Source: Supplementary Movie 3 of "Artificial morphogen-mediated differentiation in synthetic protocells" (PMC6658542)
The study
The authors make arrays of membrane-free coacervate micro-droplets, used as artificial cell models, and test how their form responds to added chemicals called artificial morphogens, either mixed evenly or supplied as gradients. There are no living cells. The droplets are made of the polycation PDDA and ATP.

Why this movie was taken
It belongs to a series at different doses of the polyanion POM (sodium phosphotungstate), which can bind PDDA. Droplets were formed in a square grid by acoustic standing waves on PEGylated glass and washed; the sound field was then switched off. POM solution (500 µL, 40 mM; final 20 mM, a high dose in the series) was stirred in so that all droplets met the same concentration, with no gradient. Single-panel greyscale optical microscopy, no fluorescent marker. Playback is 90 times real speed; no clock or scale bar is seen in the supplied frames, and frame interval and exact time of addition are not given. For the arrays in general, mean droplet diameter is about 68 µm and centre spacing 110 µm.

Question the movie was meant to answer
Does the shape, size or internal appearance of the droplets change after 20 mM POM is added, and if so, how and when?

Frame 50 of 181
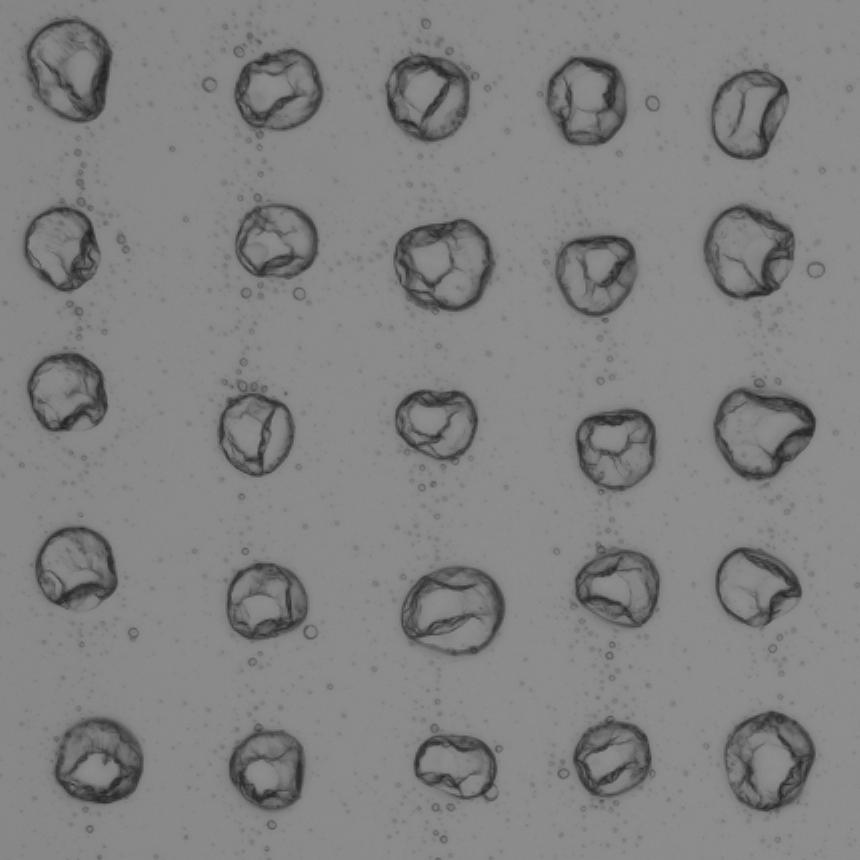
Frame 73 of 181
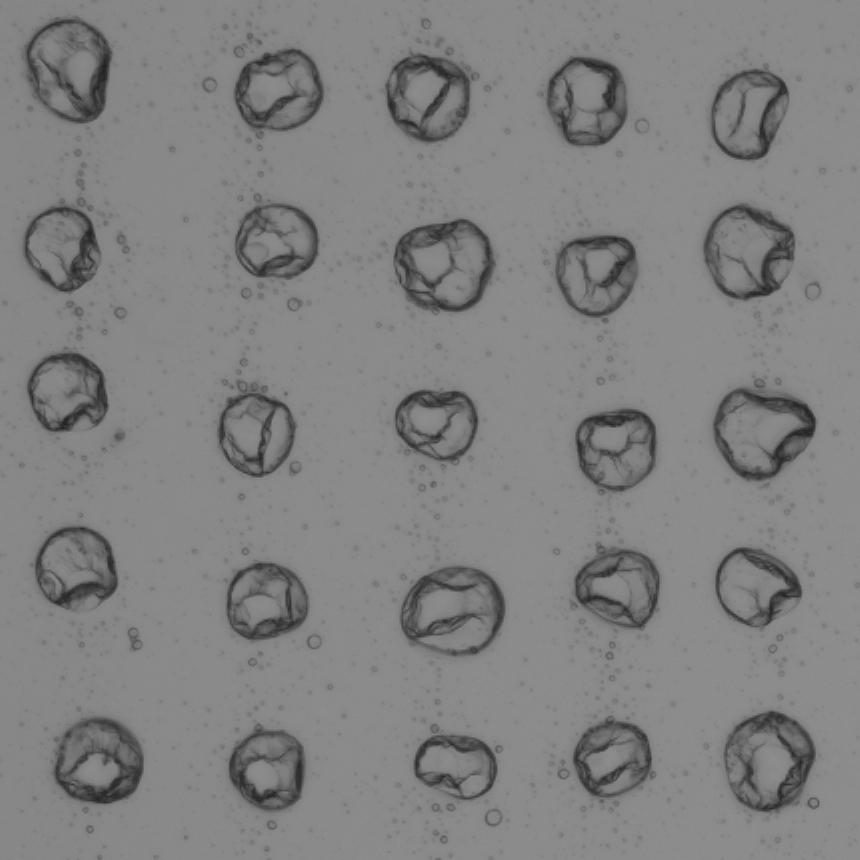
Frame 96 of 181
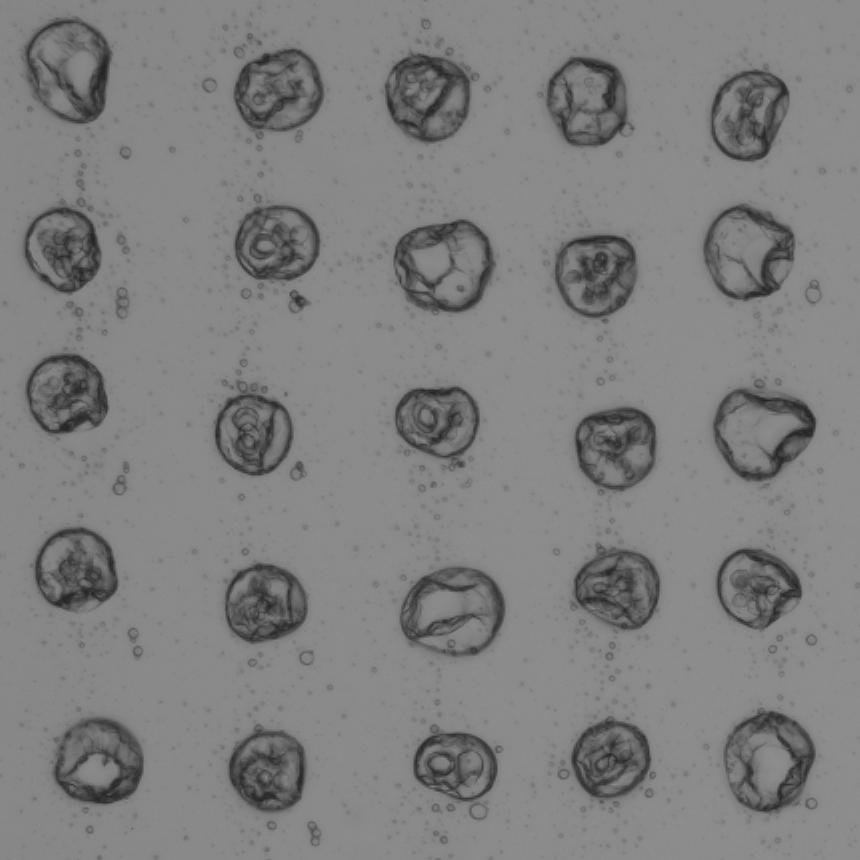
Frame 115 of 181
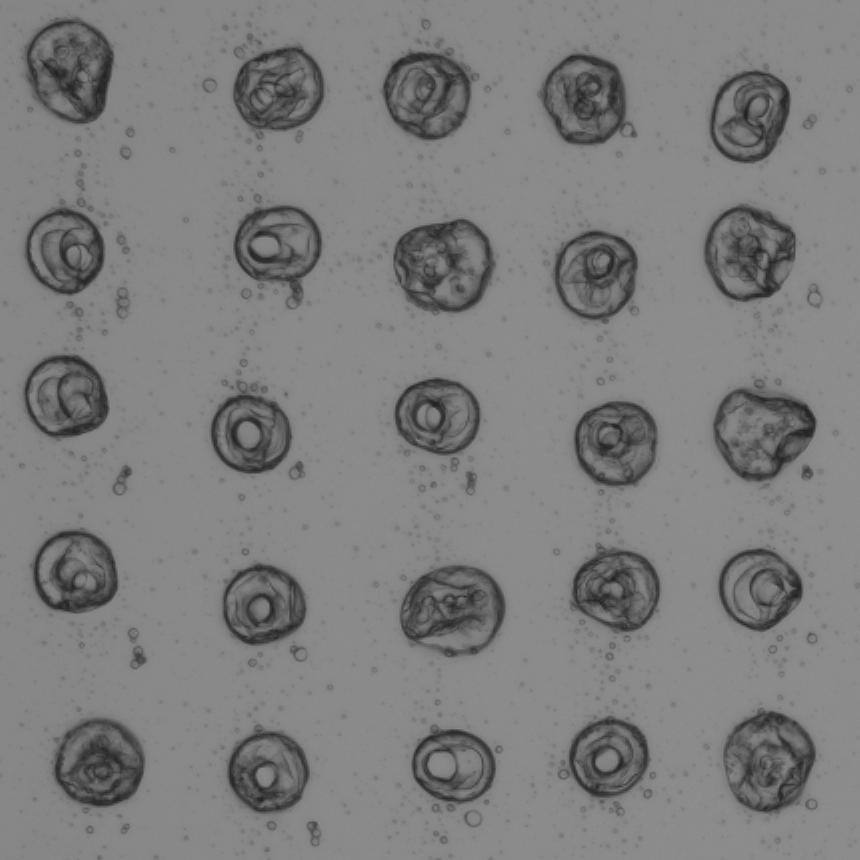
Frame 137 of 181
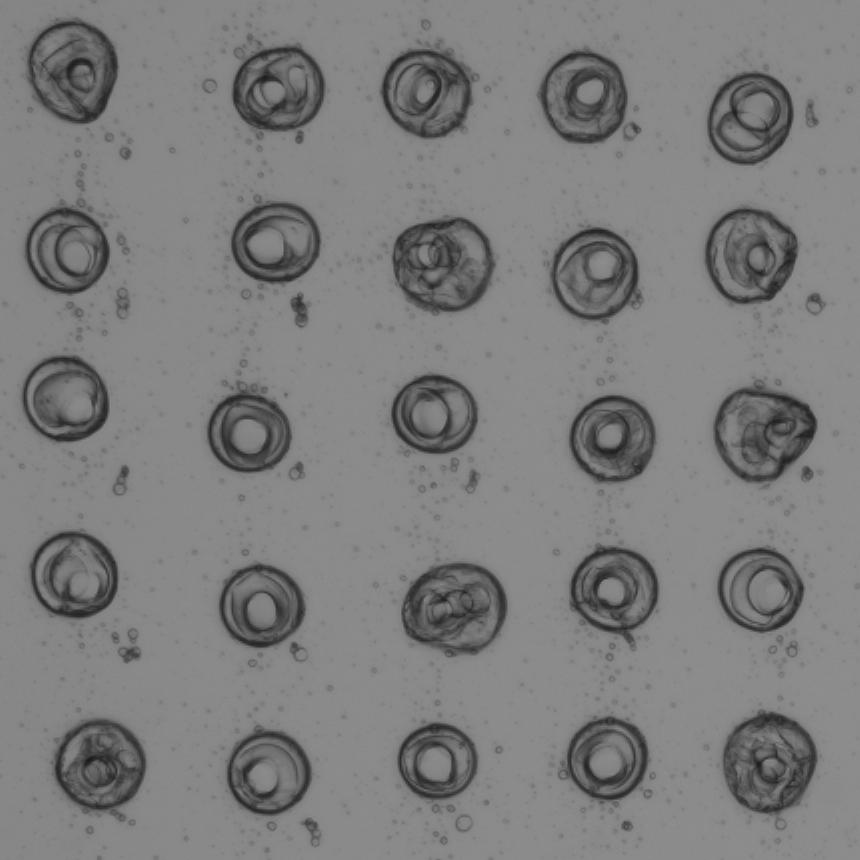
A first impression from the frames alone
Vacuole onset after a long silent stage is ordered almost perfectly by starting size. Seen: the outside barely changes from about frame 27 to 73. Compartments then appear in the smallest droplet at about frame 77 and in the widest at about frame 110; at frame 96 the eight still clear are the eight that began widest. The earlier analysis gave a rank correlation above 0.95 and a delay growing roughly as diameter to the power 1.4. Inference: the droplet behaves like a size-set timer. POM entry or ATP exit through a skin, or a front moving through the body, must reach a threshold before water separates. Random nucleation should scatter the order and would, if anything, favour larger bodies. The power falls between skin-limited (1) and body-diffusion-limited (2) transport, but the size range is too narrow to choose.

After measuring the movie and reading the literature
Bigger droplets hollow out later, by strict size
In one array of 25 artificial droplets given a sudden high dose of a binding chemical, each droplet crumpled, changed little for six minutes or more, and then filled with water pockets at a moment predicted almost entirely by its starting width, small ones first and the largest nearly three minutes later.

What cannot be tested comes first. There is no second 20 mM array among the movies, no label for POM or ATP, and 0 of 4 movies measured at other conditions show the strict order. The claim is about one array.

In that array the observation is right. At 20 mM POM, 25 of 25 droplets crumple, relax slowly, and then fill with water pockets in an order set by starting diameter. Rank correlation is 0.98-0.99 across four thresholds and holds within small and large droplets. The delays run from about 6.3 to 9.0 min (5 s per frame), with some 6 s of scatter. A count not normalised to droplet area gives 0.976. A threshold set too low gives 0.70, because slow drift triggers it in some large droplets. Vertical position may add a small term; size dominates.

Delay grows as diameter to the power 1.26-1.29 if the clock starts at addition. Pure skin-limited filling would need a start about two minutes earlier, so it is disfavoured if droplet shapes are similar. Body diffusion after a three-minute lag, or a mixture, fits equally. At half-rise the change is centred in the projected core in 25 of 25 droplets; an earlier measure agreed in 22 of 24.

Elsewhere the picture is mixed. Size ordering is moderate at 1 mM, mostly absent at 2 mM where conversion is too fast for 5 s sampling, and not significant at 0.5 mM, where conversion is slow. The last result counts against size-set delay as a general rule. SDS ordering is confounded by position.

The likeliest cause is transport into or out of the droplet, slower in larger bodies, but this is inferred. No front is visible. Plain POM entry sits badly with the paper's finding that higher dose is slower unless the skin tightens or outside osmotic pressure opposes swelling. Osmotic recovery and size-linked composition remain open.

The paper reports the delay and blames osmotic collapse, with no link to size found in the passages read. Supplementary Fig. 7 shows small droplets ahead at 9 min without comment; Supplementary Fig. 8 gives the spread only as an error bar.

Size-set internal pockets are known. In the nearest paper opened, PMC9908939, larger condensates form more and small ones none; PMC10582082 and PMC10275875 also favour large droplets. What is left as new is a precise small-first delay in which every droplet converts. Slower transport in bigger bodies is ordinary physics, so I score this as a new case of a known kind.

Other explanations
1. Osmotic recovery of the collapsed body (the paper's account), itself likely size-dependent; about 35% as the specific step, overlapping with the best reading. For: area recovers before onset; small droplets tend to have regained relatively more area at frames 27-60 (rho -0.28 to -0.39, p = 0.05-0.18). Against: outer area is flat from about frame 40, and area ratio does not predict residual timing (rho -0.05, p = 0.82).
2. Composition that varies with size from the acoustic assembly: not testable here, about 10%. It would have to track diameter very closely.
3. Collapse form: larger droplets are slightly rounder in outline (solidity against D rho 0.41-0.49 at frames 20-73), but solidity explains residual timing weakly (rho -0.36, p = 0.08). About 5%.
4. Optical visibility in thicker droplets: the 20-70% rise takes 5-11 frames with no significant size trend (rho 0.30, p = 0.15), and clear interiors turn pocketed abruptly. About 4%.
5. Position or local POM arrival: a small y term only (t up to 2.3); about 3%.
6. Random nucleation as the sole control: would scatter the order; about 1%.
7. Scoring artefact: unlikely across four thresholds and a second measure, though a threshold set too low weakens the result (0.70).

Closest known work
Nearest: PMC9908939 (opened by keyword). Poly-rA/PEG condensates nucleate inner dilute droplets when composition changes faster than diffusion; critical size follows D_eff = R^2/t; more pockets in larger ones, none in the small. Same: size-set diffusion governs internal pockets. Left as new here: a delay ordered by size, with every droplet converting and small ones first, in POM-treated PDDA/ATP droplets.
PMC10582082 (opened by keyword): active droplets above a critical radius become shells because the core is depleted. Same: core instability from diffusion. Differs: fuel-driven; only large ones convert.
PMC10275875 (opened by keyword): enzyme-treated DNA droplets; vacuoles in certain larger droplets. Differs: internal reaction, large favoured.
PMC6941959 (opened by keyword): Ru-POM version of the vesicles, with osmotic collapse at high Ru-POM; no size-ordered onset in the passages read.
PMC9400878 (abstract only): fuel-driven droplets decay together independent of volume.
The earlier POM-coacervate paper (reference 50) was not found in the open collection, so prior mention there cannot be ruled out.

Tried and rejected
Low threshold (rho 0.70; drift triggers). Position, edge, notch depth and area ratio as main causes; a small y term remains. Inscribed radius and area at frame 70 predict less well (0.88, 0.87) than starting diameter (0.984). Choosing D^1, D^2 or D^3 by fit quality: not possible. A dark front advancing in the silent stage: none seen. First-change depth in a check: 22 of 24 core-biased, two not, one unscorable; at least one of the exceptions (90 px) was scored about 15 frames before its half-rise, so probably a false trigger. Contrast of place with other doses: at 2 mM early change is stronger at 0.45-0.75 of the radius than at centre (9.2 against 6.4 grey levels at frame 7) and 1 mM is similar, but the contrast is modest, soon fades, uses another measure, and at 0.5 mM change becomes centre-heavy by frame 61; so no firm claim of a core-to-rim switch is kept. Size ordering of later texture fall at 2, 1 and 0.5 mM: not significant.

